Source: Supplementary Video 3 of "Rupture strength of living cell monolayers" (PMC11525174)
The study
The authors grow single-layer sheets of MDCK cells (dog kidney epithelium) between two test rods, digest away the collagen underneath so that the sheet hangs freely in medium, and study how such sheets respond to mechanical stress, either applied from outside or generated by the cells themselves.

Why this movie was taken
It belongs to the experiments on stress generated by the cells. A wild-type monolayer is treated with 20 nM calyculin, a phosphatase inhibitor used here to increase myosin contractility; it is added at time 0. No stretch is applied: the distance between the rods is held constant while tension is recorded separately. Low-magnification bright-field imaging (2x objective), single panel, no fluorescent marker. The two long upright bright structures are the test rods, and the monolayer spans the gap between them. The printed clock is in seconds and runs from 0 to 6888 s. Scale bar 500 µm.

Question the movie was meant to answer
Does the shape or integrity of a suspended monolayer change over time after calyculin is added, and if so when, where and how?

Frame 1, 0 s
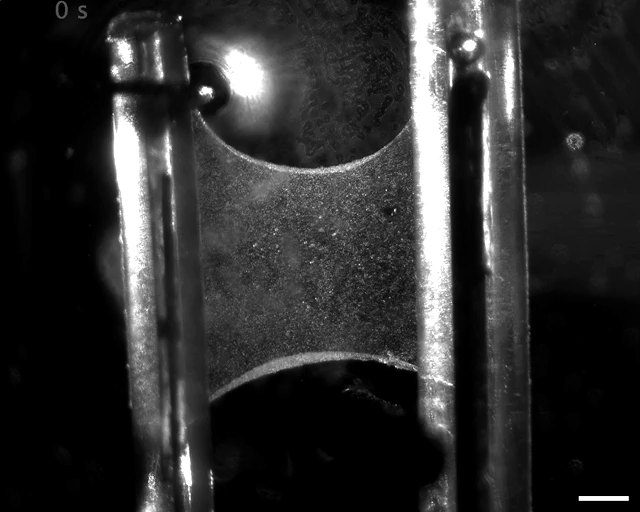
The MDCK monolayer hangs between the two rods as a living sheet, probably tens of thousands of cells across a gap of about 2 mm, with no collagen left to share the load. Force has to pass from cell to cell: myosin II pulls on each cell's actin cortex, cadherin junctions hand the pull to neighbours, and keratin filaments anchored at desmosomes are known to bear load when epithelia are strained. Normally myosin phosphatase limits contraction by dephosphorylating the myosin light chain. Calyculin blocks PP1 and PP2A, so phosphorylated myosin should accumulate and the cells should pull harder. With the rods held apart, the sheet cannot shorten between them, so that pull should become rising tension, testing whether junctions withstand forces the tissue makes itself.

At time 0 the sheet is continuous, attached to both rods and already under tension: its two free edges bow smoothly inward, as a contractile sheet's unsupported margins do. The brighter bands along these edges, broader on the lower one, suggest tissue that is thickened or curled over. One small dark spot near the right rod could be a minor defect or an extruded cell; this magnification cannot tell. The drug has only just been added, so this is the baseline.

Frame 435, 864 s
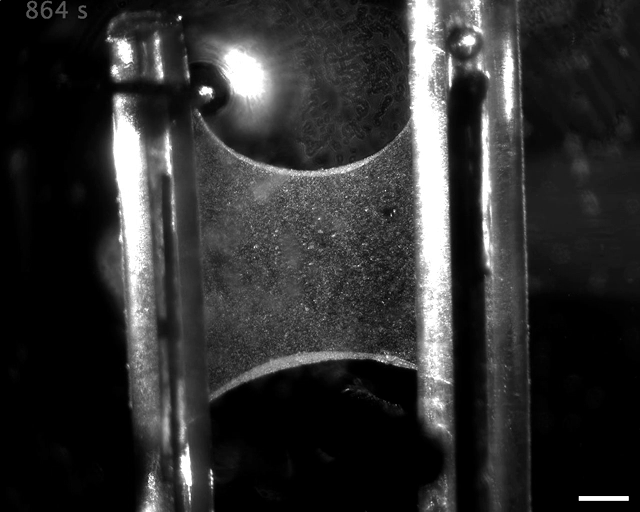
The monolayer holds together through the first 14 minutes of calyculin, with no visible tear and no detachment from either rod, but it is not perfectly still. Within about 4 minutes its upper free edge dips inward by some 20–35 µm and the lower edge, after a brief outward wobble of about 15 µm, settles a few µm inward, so the waist narrows by nearly 2%. The sheet then gives part of this back and is about 1% narrower than at the start by 864 s. The rods stay put, so the tissue itself moved. An early burst of contraction could do this, but so could the disturbance of adding the drug, and specks across the sheet sag with the upper edge, which favours a passive shift of the whole sheet.

The near-stillness does not mean the cells are relaxed. Because the rods are fixed, myosin can raise tension almost isometrically, and a free edge's curvature depends on the balance between tension along the edge and tension in the sheet; if both rise together, the outline barely changes. Alternatively, the drug may have raised contractility only a little so far. The small dark spot near the right rod has not grown, so if it is a defect, the junctions around it are withstanding the present load.

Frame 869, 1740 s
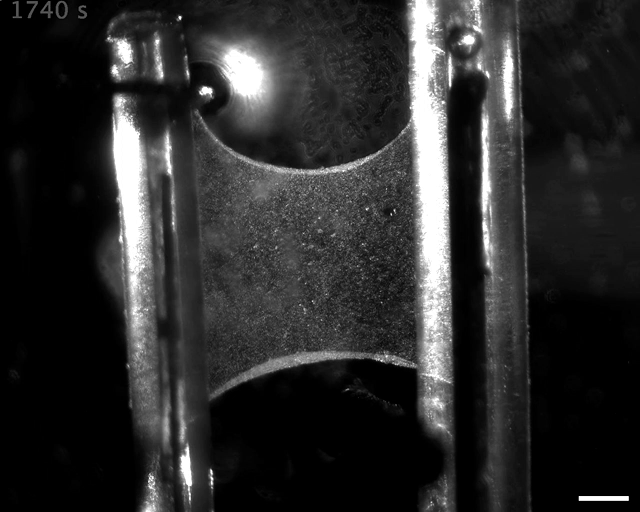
The monolayer is still intact 29 minutes into calyculin, and its cells keep passing load from rod to rod without any visible failure. Both free edges keep their curvature, both attachments hold, and the dark spot near the right rod has not widened. The upper edge has eased outward by roughly 10–15 µm since 864 s, so the sheet has now recovered about two thirds of the narrowing of the first minutes and its waist is less than 1% below the starting width. A dip that reverses while the drug is still present is better read as a disturbance followed by slow settling than as the start of sustained contraction.

Bright specks in the sheet keep their relative positions, which argues against large-scale flow or local tearing at this resolution. If myosin is pulling harder by now, as expected from phosphatase inhibition, the cells are probably balancing one another, and the junctions and keratin–desmosome network are bearing the load. A stable outline cannot show whether tension is rising or has levelled off; that needs the force record.

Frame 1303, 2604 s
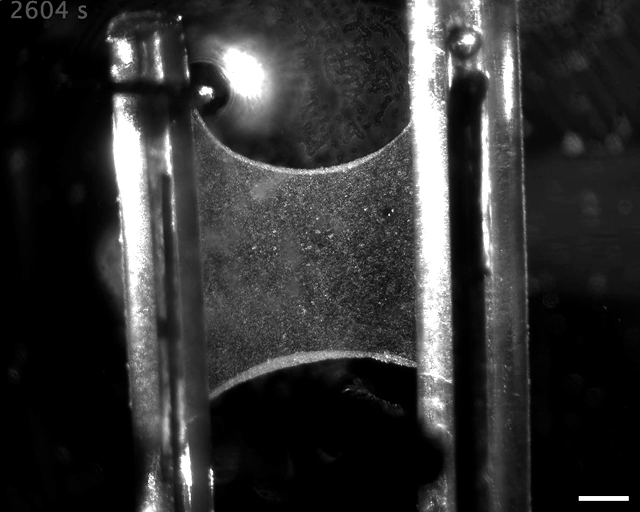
The monolayer still holds at 43 minutes of calyculin, with its cells carrying whatever tension they generate and no visible failure. The sheet stays attached along both rods and its free edges keep their bowed outline: the lower one has crept inward by about 5 µm, the waist is about 1% below its starting width, and specks have shifted by no more than about 20 µm, with no opening gap. The dark spot near the right rod has shrunk by roughly 40% in area since 1740 s and become fainter, while the two bright specks beside it stay sharp. That argues against a crack growing under load, and against a simple loss of focus; cells may be closing in over a thin or missing patch, or material lying on the sheet may be clearing.

A second stable quarter-hour means that any added myosin pull is still being balanced across the sheet. If tension has risen, it remains below what the junctions and the rod attachments can bear. Damage could be building up in individual cell contacts without showing at this magnification, so the intact outline does not prove that the junctions are unharmed.

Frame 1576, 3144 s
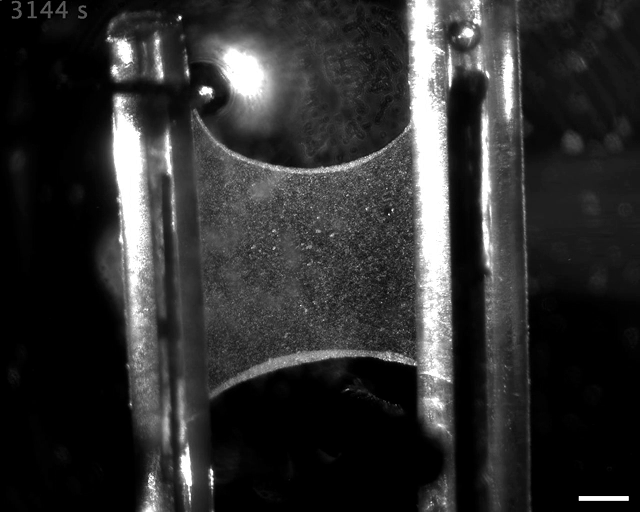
The monolayer stays intact to 52 minutes in calyculin, with only a hint that it is starting to draw in. The upper free edge holds its curvature, and the tissue stays attached along both rods. The lower edge has crept inward a little further, by under 10 µm at mid-span and about 15 µm near the right rod. That is barely above what can be resolved, but it continues the direction of the previous quarter-hour and could be slow contraction. The brighter specks keep the same arrangement, so groups of cells are not flowing or pulling apart on a scale these images can resolve.

The dark spot near the right rod keeps shrinking and fading, so it gives no sign of becoming a crack; the surrounding cells may be closing it. The sheet's texture looks slightly finer and more even, and some specks are fainter. Cells under rising cortical tension could change their surface relief and scatter light differently, but a small focus change would look the same, so I would not read this as a response to the drug.

If contractility is still increasing, the load is probably being shared among many junctions, and any bonds that break are being replaced or backed up by neighbours before a gap can open.

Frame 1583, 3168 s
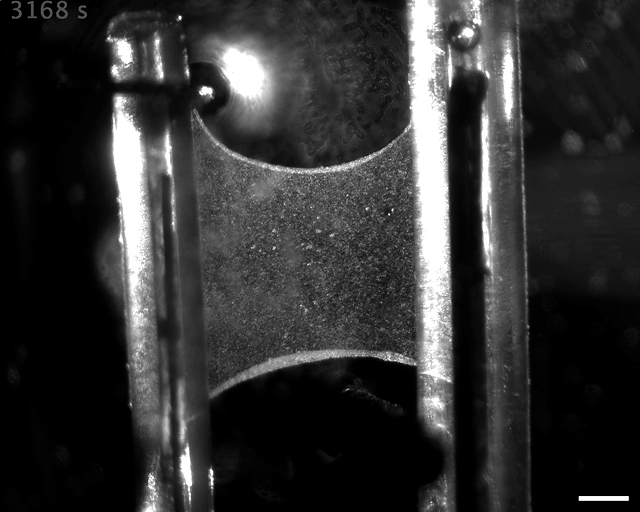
The monolayer did not visibly change over these 24 seconds. Its cells still hold both bowed free edges in place and stay attached to both rods, and the bright specks keep their arrangement. The dark spot near the right rod, with the bright specks beside it, has not clearly widened, so it still gives no sign of a spreading crack.

So short an interval says little about the slow rise in myosin activity that calyculin should cause. It does show that no rapid failure is under way: if junctions were giving way one after another, the load shed by each broken contact would pass to its neighbours, and a gap could be expected to open and grow. At 53 minutes, the tissue probably remains close to mechanical balance, although individual contacts could be breaking and re-forming below this resolution.

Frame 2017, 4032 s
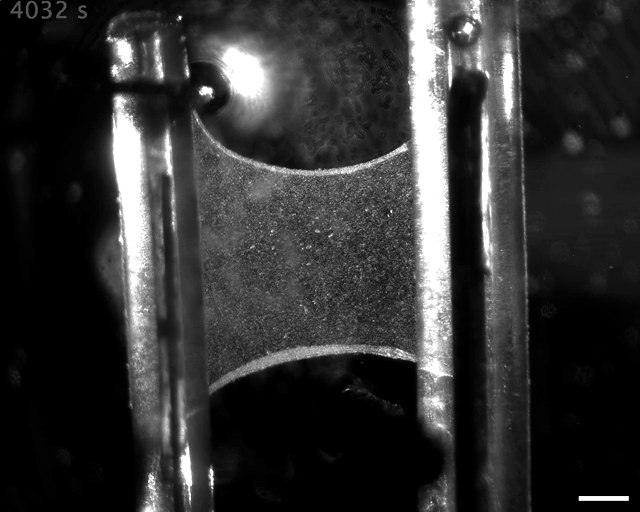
The monolayer has begun to contract across its unsupported width and to lose its grip at one corner, the first clear shape change since calyculin was added. The lower free edge's slow creep gathers pace and carries it inward by roughly 50 µm, and the upper edge dips slightly, so the waist narrows by about 3%. Where the upper edge meets the right rod, the tissue holds until about 3600 s, is slipping by about 3650–3700 s, and by 4032 s its thick margin ends in a bright, blunt tip with the corner about 150 µm further along the rod.

Rising myosin pull is the likely cause, since narrowing and corner retreat develop over the same minutes. The thickened margin probably carries concentrated tension into its corner anchorage, so the cells there would peel first and then bunch up, brightening the tip. Weakening adhesion under phosphatase inhibition could contribute.

Cell–cell cohesion still outlasts this attachment: no hole opens in the sheet. The dark spot near the right rod has shrunk until it is barely distinguishable from the texture around it, so it still looks like a defect being closed or covered.

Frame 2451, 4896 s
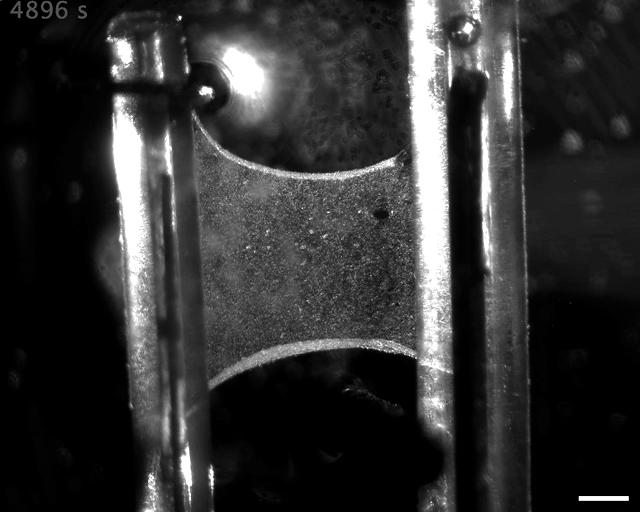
The monolayer has begun to fracture: its cells have lost contact with one another and opened a hole inside the sheet, near the right rod. It appears at the site of the old dark spot, beside the same bright specks, after that spot had almost closed: still faint at 4320 s, distinct at 4464 s and markedly wider by 4608 s, then growing more slowly to about 150 by 100 µm. This makes a pre-existing weak point more likely than a harmless shed cell.

The tissue is also redistributing its length between the fixed rods. Specks in the middle of the sheet have moved about 65 µm toward the left rod, while tissue close to either rod moved only about 20 µm. The left part of the sheet has therefore shortened and a band a few hundred µm wide beside the right rod has been stretched. The hole lies in that band with its long axis rod to rod, and below it the tissue darkens along an irregular line with a few tiny pits, probably where cells are thinning or losing contacts. Its slowing suggests that surrounding junctions still resist, perhaps with keratin–desmosome support.

The sheet also keeps narrowing, with the lower edge about 50 µm further in and the upper edge less. The thick upper margin has drawn back some 150 µm from the right rod, leaving a thinner, ragged web behind. Rising myosin pull probably drives these changes, though calyculin could also weaken junctions directly.

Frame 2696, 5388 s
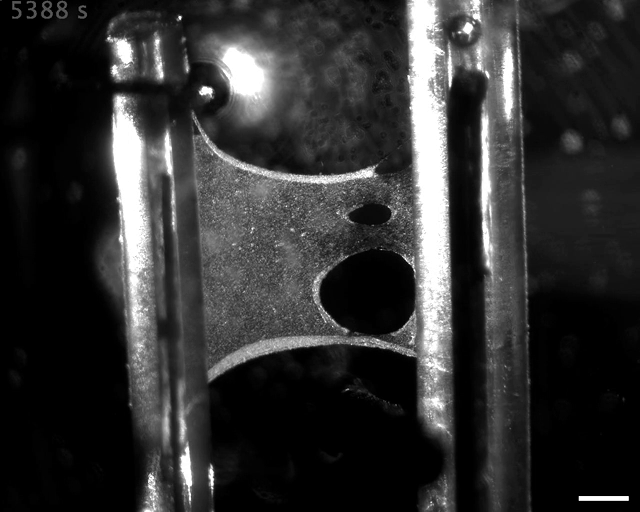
The monolayer's fracture becomes abrupt: cells separate at several new sites near the right rod, and the openings join. The old hole barely changes until about 5148 s while the middle of the sheet keeps contracting toward the left rod, by a further 40 µm or so, stretching the darkened band below the hole. Pits in that band cluster by about 5200 s and open into a hole by 5220 s; a small one lies above it by 5244 s and another near the lower margin by 5256 s. They merge between about 5340 and 5388 s into one roughly 950 by 950 µm, reaching the rod.

Each broken contact probably passes load to its neighbours, so the line of holes across the tension axis suggests a band weakened along its whole length by local stretching rather than one spreading crack. This revises my emphasis on the old defect, which widens late to about 400 by 250 µm and was not the main failure site.

Specks recoil roughly 150 µm toward the left rod and tissue bunches into a bright rim, consistent with released tension, probably myosin-driven. The thick lower margin still bridges the rods. The upper one has retreated further, and the web it left behind has itself opened, leaving a thin strand from the margin's end to the right rod.

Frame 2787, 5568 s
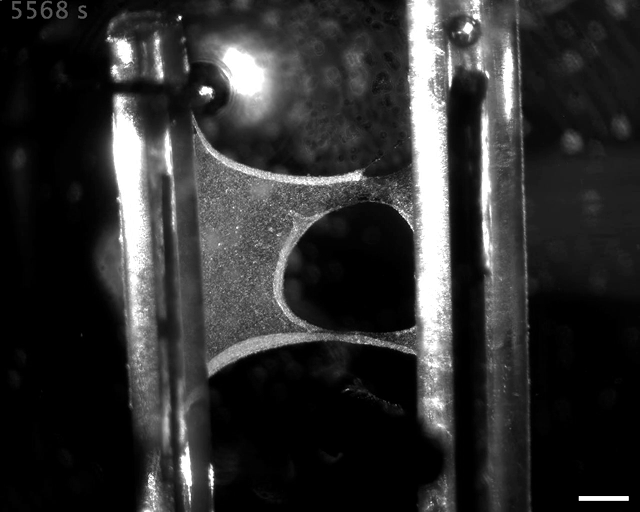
The monolayer loses the strip of cells separating its two holes, so fracture now advances by rupture of a load-bearing bridge. After the previous failure the tissue settles: the large hole's rim retreats about 125 µm by 5424 s, then another 130 µm or so by 5544 s at a slowing pace, like a viscoelastic sheet relaxing toward a new balance. Meanwhile the strip darkens, probably as its cells thin under load inherited from lost neighbours, a small slit opens inside it from about 5460 s, and the old hole lengthens to nearly 600 µm.

Between 5544 and 5568 s the strip breaks. At 5556 s the slit has joined the large hole and only a thin arch of cells remains; 12 s later it is gone, the holes are one about 1.3 mm across, and the rim has jumped roughly another 100 µm toward the left rod. A spur on that rim is probably the recoiled stump. The rim's thicker, brighter band suggests bunched cells, through recoil, active contraction or both.

The thick upper margin's cut end retreats about 130 µm, so load near the right rod now falls on a thin upper web, in which dark slits are appearing, and the lower margin, which both still hold.

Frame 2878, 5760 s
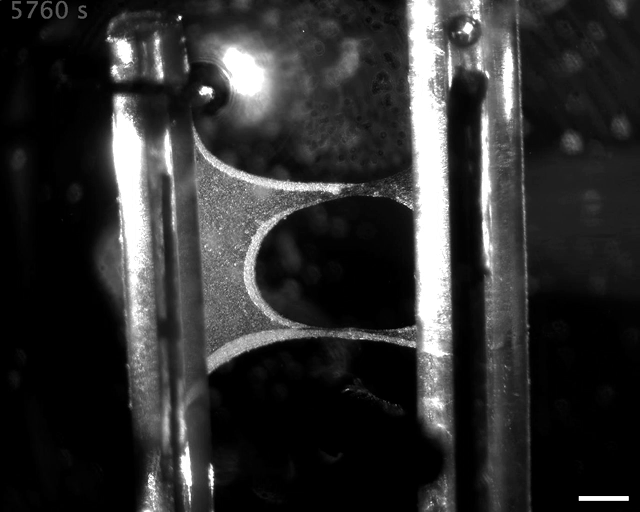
The monolayer keeps failing by losing its bridges, and the upper one is now much weakened. A thin strand from the thick upper margin's cut end to the right rod snaps between 5604 and 5616 s; the margin dips over 100 µm inward, and by 5760 s its end has retreated about 200 µm toward the left rod. A slit in the web below opens into the large hole by about 5712 s, leaving the bridge at roughly half its former width. Fewer cells there must therefore carry the pull.

The hole's rim retreats about 300 µm, roughly 100 µm within the first 36 s and then more slowly, but still at about 1 µm/s at the end, much the same pace as before the strip broke. That persistent creep, with no sign of stopping, suggests continued loss of support plus ongoing, probably myosin-driven contraction on top of viscous relaxation. The rim brightens and absorbs its spur, as expected if its cells bunch under line tension. Whether an actin cable forms cannot be seen here.

The lower bridge thins slightly but holds.

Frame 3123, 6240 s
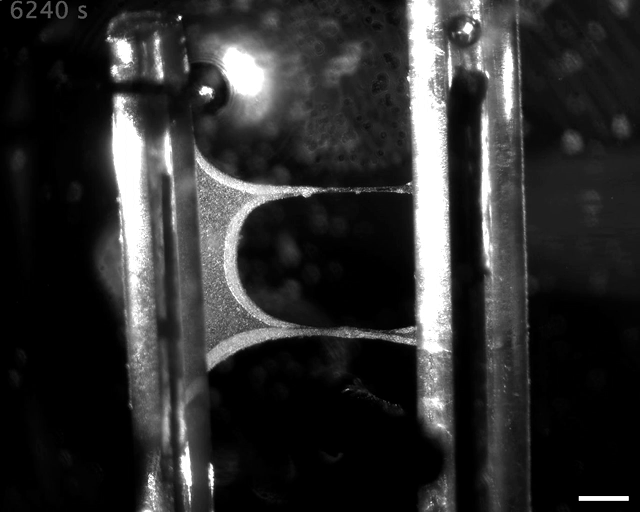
The monolayer's last upper support is reduced from a web to a cord, yet its cells still link both rods. The web thins gradually for about 6 minutes and has visible gaps with fine strands across them by about 6120 s. Between 6192 and 6204 s the uppermost strand of its flared attachment parts, and the rest gathers into one straight strand some 50 µm wide, probably taut, with only a small fork at the right rod. The thick margin's end retreats about 330 µm in all, roughly a third of it in the last 72 s, bunching into a knob as its support weakens.

The hole's rim retreats about 160 µm toward the left rod, three quarters of it before 6000 s, and its bright band widens slightly. Slow creep without a large break fits viscous relaxation plus ongoing, probably myosin-driven contraction that gathers cells into the rim. Margin and rim now merge into the cord, so surviving tissue is concentrated along lines of tension.

The lower bridge thins somewhat but stays attached, its thicker margin probably sharing load among more junctions.

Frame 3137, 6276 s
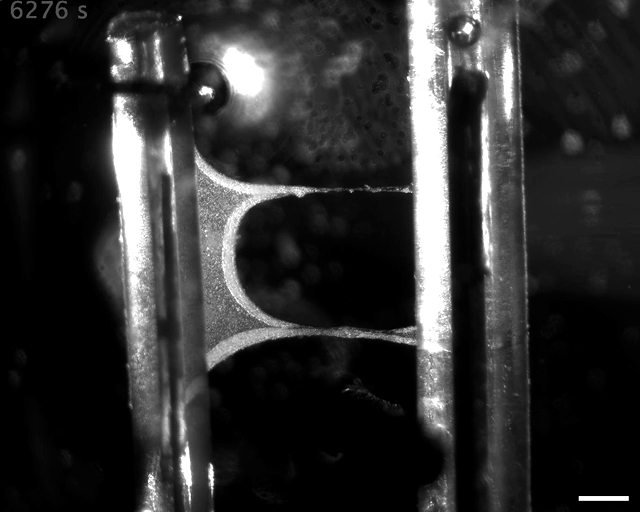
The monolayer's upper cord partly fails: some of its cells apparently lose contact while the rest still link the rods. By 6252 s a tuft stands on the strand about midway between knob and rod. Over the next 24 s it shifts slightly toward the right rod, while a nearby bead moves toward the knob. Opposite motion with thinner cord between suggests a parted strand recoiling both ways, though cells yielding and stretching apart would look similar.

The knob retreats about 65 µm toward the left rod, mostly in the first 12 s, and the hole's rim shifts perhaps 20 µm. This fast-then-slow motion fits release of tension followed by viscous settling; slow contraction alone would not produce the early jump. The small fork still anchoring the cord at 6240 s also collapses.

The remaining cord probably bears more load per cell. The lower bridge barely changes, so it shows no damage from any load passed to it.

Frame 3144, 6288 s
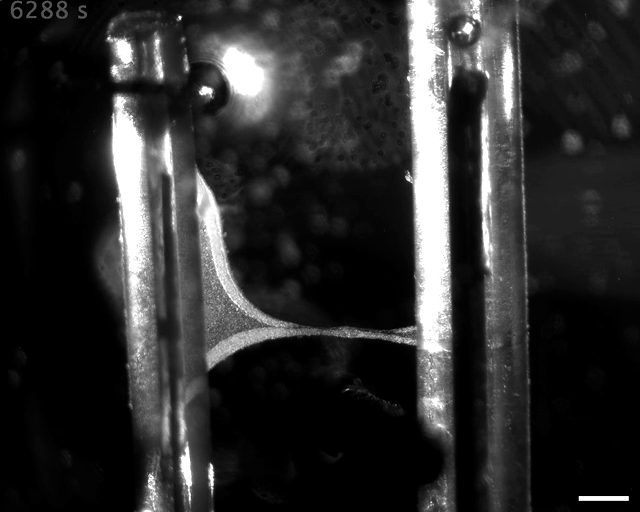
The monolayer's last upper link fails: cells in the cord lose contact within these 12 s, leaving the lower bridge as the only tissue joining the rods. This supports the earlier reading that the surviving cord was overloaded after partial failure.

The knob and thick margin fly back roughly 0.9 mm to the left rod, averaging at least 75 µm/s. That is far too fast for new myosin contraction; the tissue is releasing elastic tension that probably built up through myosin pulling against fixed rods. Only a small tuft remains at the right rod, displaced by about 100 µm, so the cord either broke near there or left a stump that recoiled.

The hole is now open to the medium. Upper margin and rim collapse into one steep free edge, apparently folded near the left rod, where the tissue's upper corner sits about 200 µm lower, through peeling or folding. The lower bridge barely changes, so its junctions withstand the sudden shift in load.

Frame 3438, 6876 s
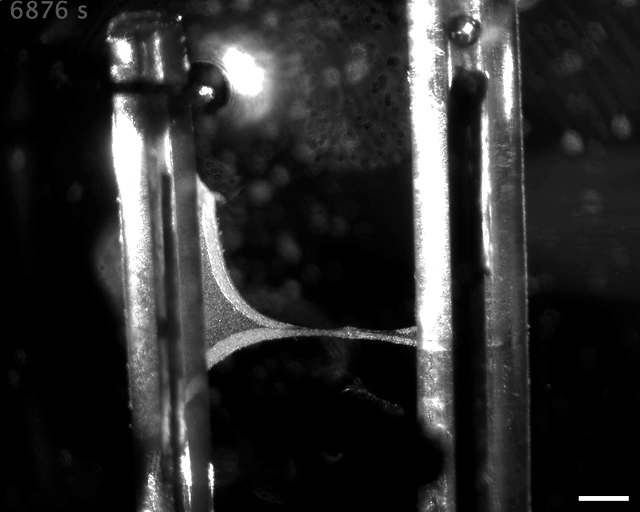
The monolayer's remnant settles into a new mechanical balance, with the lower bridge still joining the rods almost 10 minutes after the last upper link failed. On the left side, the steep free edge draws in by about 40 µm over most of its length and up to 80 µm near its upper corner, fastest in the first 90 s and hardly at all after about 6700 s. Fast recoil followed by slowing settling fits a viscoelastic tissue that has already released most of its stored tension.

The collapsed knob becomes a short hook at the upper corner by 6384 s and persists, probably as unloaded, bunched cells. The tuft at the right rod disappears over the same period; retraction against the rod or detachment would look alike.

The bridge keeps its path and roughly its width, but it is not wholly unchanged. Near the right rod it flares into two thick margins with thinner tissue between them, and where they meet, that tissue darkens gradually by about a quarter, as if its cells were thinning. The cells probably still pull, and the thick margins, with more junctions sharing the load, may hold them below rupture. Calyculin therefore has not caused general loss of cell–cell adhesion here, although weakened junctions elsewhere remain possible. Only the force record could show how much tension the bridge carries.

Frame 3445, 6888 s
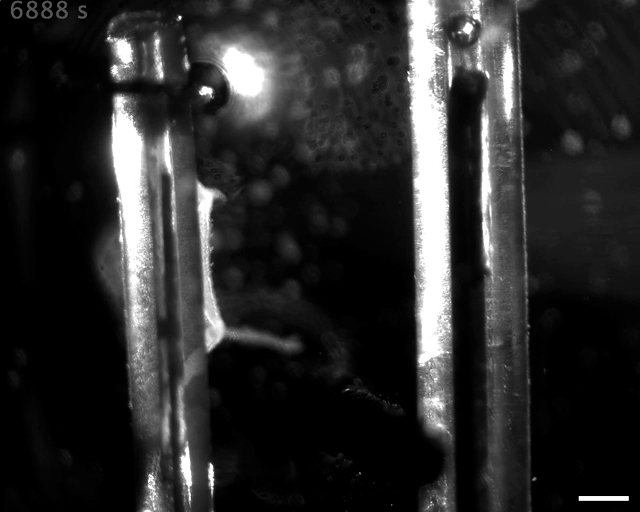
The monolayer fails completely: its last bridge lets go within these 12 s, so no tissue visibly links the rods. The cord's free end now lies about 1.1 mm from the right rod, a recoil of at least 95 µm/s, which again means release of stored elastic tension rather than new contraction. No stump remains in the gap, so the break was at or very near the rod, where the bridge flared into two thick margins with a thin web between. Bright material still covers that part of the rod, and its lower border, which had been drawn up toward the bridge, has shifted back by more than 100 µm on the side facing the gap. If that layer is cells, as it appears, they recoiled too and stayed stuck, which favours rupture between cells at the rod's edge over loss of adhesion to the rod.

The remnant collapses into a narrow strip along the left rod, its corners drawn closer together. The blurred cord, about 0.8 mm long, has left the focal plane, so its shortening is uncertain, but its cells still cohere.

My view that the bridge was held below rupture was wrong: the quiet was probably delayed failure under sustained load. The sheet thus looked intact for about an hour, narrowed, fractured near the right rod, then lost its bridges one by one.

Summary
The suspended MDCK monolayer is a load-bearing network: myosin pulls on each cell's cortex, junctions pass the pull on, and fixed rods turn contraction into tension. Calyculin should raise that pull by blocking myosin dephosphorylation. After a small, largely reversed dip in the first minutes, the sheet kept its shape to within about 1% until about 3170 s, although its lower edge was already creeping inward. The upper corner began slipping along the right rod after 3600 s, and by 4032 s the waist had narrowed by about 4%. The middle of the sheet then moved toward the left rod and stretched a band beside the right rod. There an old, nearly closed dark spot reopened as a hole by 4464 s. New holes below it opened from 5220 s and merged by 5388 s, and the strip between the two openings broke by 5568 s. The rim then crept toward the left rod, brightening as tissue probably bunched there, and by 6240 s two cords carried the load. The upper one broke by 6288 s and the lower by 6888 s, leaving a remnant on the left rod. Slow narrowing and creep fit contraction plus viscous relaxation; the fast recoils show release of stored tension.

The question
Yes: the monolayer changed shape and then lost its integrity. The movie answers when and where clearly, but how only partly. The frames at 0 and 3144 s show a nearly unchanged sheet, 4032 s shows narrowing and corner retreat, and 4464 s shows a distinct hole. The frame at 5388 s shows that the main fracture lay inside the sheet near the right rod; 6240, 6288 and 6888 s show reduction to cords and complete separation. Failure proceeded by local stretching, holes merging and bridges breaking. Rising myosin tension is the likely cause. A companion movie of the same study supports this: a sheet incubated first with blebbistatin and then given calyculin widened by about 2% instead of narrowing and was still whole at 5990 s. That is one sheet of a different shape, and this movie reports no force, myosin or junctions, so weakened adhesion could still contribute. In stretched MDCK islands, moderately lowering contractility also reduces rupture of cell contacts (PMC13370384).

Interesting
1. Holes formed in a band near one rod that had been stretched while the rest of the sheet shortened, and the old defect was not the main failure site. Weaker contraction or weaker contacts in that band could let it yield first, or chance may have chosen the side. The pattern is clear, its cause uncertain. Replicates, tension mapping and E-cadherin and keratin imaging would test this.

2. The hole's rim became a broad bright band as it retreated. Its cells may be bunching, folding or assembling an actomyosin cable; thickening is likely, a cable only a guess. Confocal imaging of actin, myosin and nuclei, with laser cuts to the rim, would distinguish these.

3. The lower bridge looked nearly stable for almost 10 minutes, then failed within 12 s at or near the rod. Thin tissue at its flare had slowly darkened, and a bright layer on the rod stayed and recoiled, so hidden damage between cells is more likely than loss of rod adhesion. I am moderately confident of delayed failure under sustained load, less so of its exact site. High-magnification junction imaging with force recording, and blebbistatin added during the quiet period, would test it.

